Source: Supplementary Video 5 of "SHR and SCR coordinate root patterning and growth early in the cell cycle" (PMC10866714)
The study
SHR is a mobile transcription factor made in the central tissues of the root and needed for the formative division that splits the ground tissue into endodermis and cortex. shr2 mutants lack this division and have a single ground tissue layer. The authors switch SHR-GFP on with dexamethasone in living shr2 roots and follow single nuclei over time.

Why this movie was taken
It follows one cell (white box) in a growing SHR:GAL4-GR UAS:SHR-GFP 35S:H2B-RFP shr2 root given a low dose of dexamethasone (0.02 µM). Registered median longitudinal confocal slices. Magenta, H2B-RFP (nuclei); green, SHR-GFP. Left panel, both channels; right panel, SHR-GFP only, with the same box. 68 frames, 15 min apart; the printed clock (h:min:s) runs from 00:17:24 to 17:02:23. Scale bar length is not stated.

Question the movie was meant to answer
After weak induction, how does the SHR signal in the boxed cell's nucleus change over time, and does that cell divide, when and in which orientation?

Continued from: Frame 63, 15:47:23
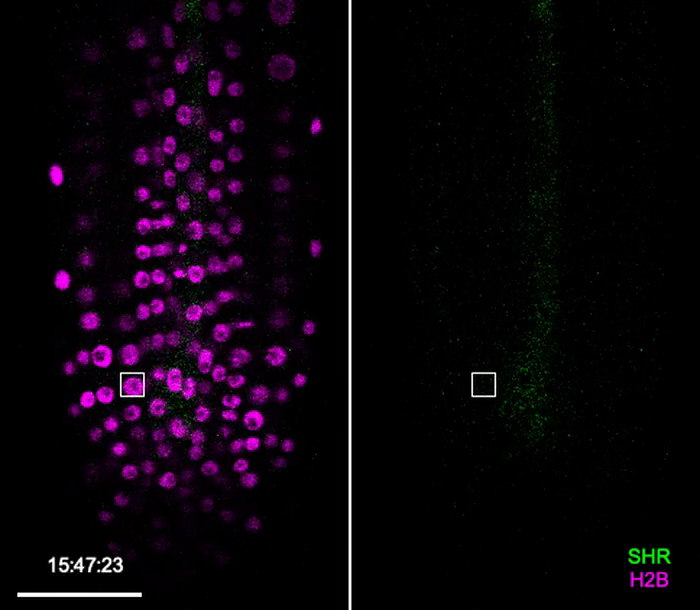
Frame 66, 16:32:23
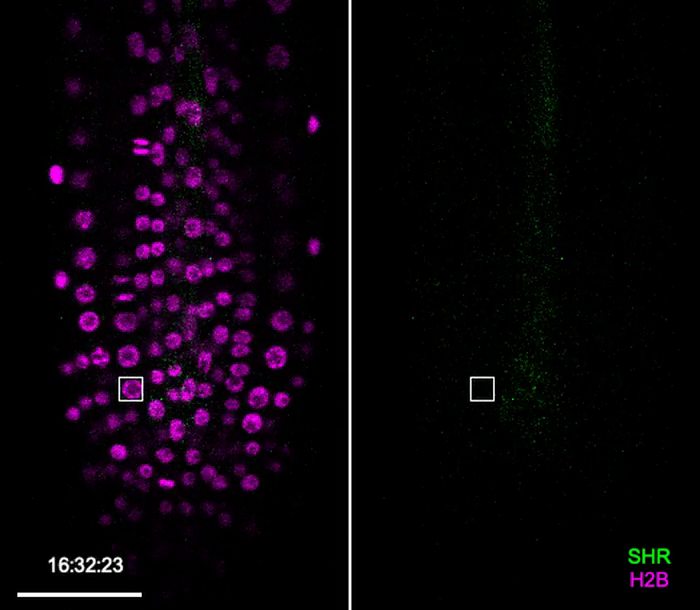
The boxed cell remains in interphase, its chromatin dispersed around a probable nucleolus and SHR-GFP back at background, even as its own file divides. Three cells shootward in that probable ground tissue file, a cell shows two thin chromatin sets separated lengthwise at 16:32. The boxed cell's delay therefore reflects its own cycle timing rather than a general arrest. SHR-GFP beside the niche looks weaker at 16:32, but a focal shift in that frame prevents reading this step as loss.

On the opposite flank, the plate seen at 15:47 separates lengthwise by 16:02. The next cell rootward, a probable plate at 16:02, follows by 16:17, and compact nuclei lie in line by 16:32. Both divisions extend the single layer, without detectable SHR at mitosis.

Within the SHR domain beside the niche, a stele cell separates its chromatin lengthwise by 16:17 and its daughters are rounding by 16:32. Farther shootward, a probable pericycle cell goes from a rounded nucleus to lengthwise separation between 16:17 and 16:32. All these divisions look transverse.

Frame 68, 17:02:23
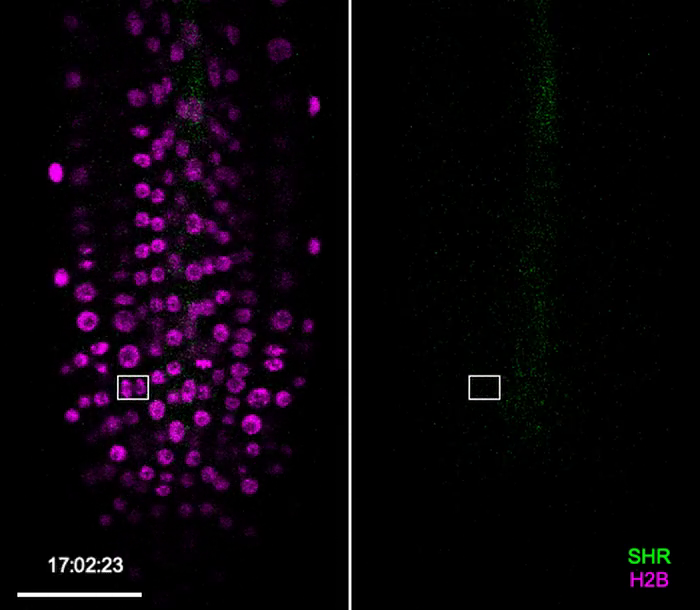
The boxed cell has divided periclinally, the formative orientation that shr2 ground tissue normally lacks. Its nucleus was still rounded at 16:32. By 16:47 its chromatin had split into two sets side by side across the root's radius, and at 17:02 two nuclei lie there, one toward the stele and one outward. The new wall, though unlabelled, should therefore run parallel to the root axis, adding a layer. Metaphase fell between frames.

SHR-GFP in this nucleus is at background through mitosis, so a large pool at division is not required. The cell did carry SHR earlier: it rose from about 04:47, peaked around 07:32 and had mostly drained by 13:02, leaving some nine hours between peak and division. The simplest reading is that this weak, passing exposure, received while the nucleus was still small and probably early in its cycle, fixed the division plane; persistent sub-threshold SHR is also possible.

Nearby outer-layer cells on both flanks formed plates at 16:47 and separated lengthwise by 17:02, so the boxed cell's turn is specific rather than root-wide.

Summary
SHR acts as a short-range signal: stele cells make it, and ground tissue cells that receive it can switch from transverse to periclinal division. In this shr2 root, dexamethasone should free GAL4-GR to drive SHR-GFP in the stele. SHR-GFP became detectable around 03:17 as a haze near the stem cell niche, peaked there around 06:17–06:47, fell to half by about 09:15 and to under a tenth by the end. Its presence in both nuclei and cytoplasm fits a mobile pool. Weak nuclear SHR-GFP followed in ground tissue on both flanks: the boxed nucleus gained it from about 04:47, peaked around 07:32 and drained slowly. Meanwhile the meristem kept dividing transversely, in stele cells with SHR and in outer layers without detectable SHR. The boxed nucleus grew by almost half in section but stayed in interphase through 16:32. By 16:47 its chromatin had separated radially, and by 17:02 two nuclei lay side by side, as expected for a division that adds a layer.

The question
The boxed nucleus shows a low, transient SHR pulse, then a formative division. Its SHR-GFP is at background until about 04:30, about seven times background at 06:02, highest around 07:32 (about 16 times background, still below the nearby stele), about 60% of that at 09:17, 40% at 10:02, a fifth at 11:32, twice background at 14:17 and at background by 16:32. A neighbouring outer-layer nucleus never rises, so the pulse is not haze. The cell divides periclinally: one rounded nucleus at 16:32, two radially separated chromatin sets at 16:47, paired nuclei at 17:02. The new wall is unlabelled, so its plane is inferred. High SHR at division is therefore not required. That the early pulse set the plane is the likeliest reading, but timing in one cell cannot prove it.

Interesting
First, about nine hours separate the SHR peak from division, and the pulse came while the nucleus was small, probably early in its cycle. The cell may commit then and remember the exposure, for example through the bistable circuit proposed for SHR–SCR, CYCD6;1 and RBR (PMC8513229). I am moderately confident, since undetected SHR could persist. Combining a cell cycle phase marker with timed SHR degradation would test this.

Second, exposure alone did not predict orientation. The nucleus just rootward held at least as much SHR around 07:00–10:00 yet divided transversely at 13:17–13:32, and two SHR-exposed cells across the stele did so at 15:02–15:32. These cells nearest the niche may be initials, or may have met SHR at a different cycle phase or with less SCARECROW. The divisions are clear; the cells' identities are not. Three-dimensional tracking with membrane, phase and SCR markers would help.

Third, the source itself was a pulse: SHR-GFP beside the niche fell more than tenfold from its peak while H2B-RFP stayed fairly steady, and by 17:02 the shootward stele was relatively brighter. At the much higher dose in a companion movie of the same line the stele stays bright for over 13 hours, so the inducer is probably running down here; dilution by division, turnover and bleaching could add. Replenishing dexamethasone and using a non-mobile GFP under the same driver would separate these.

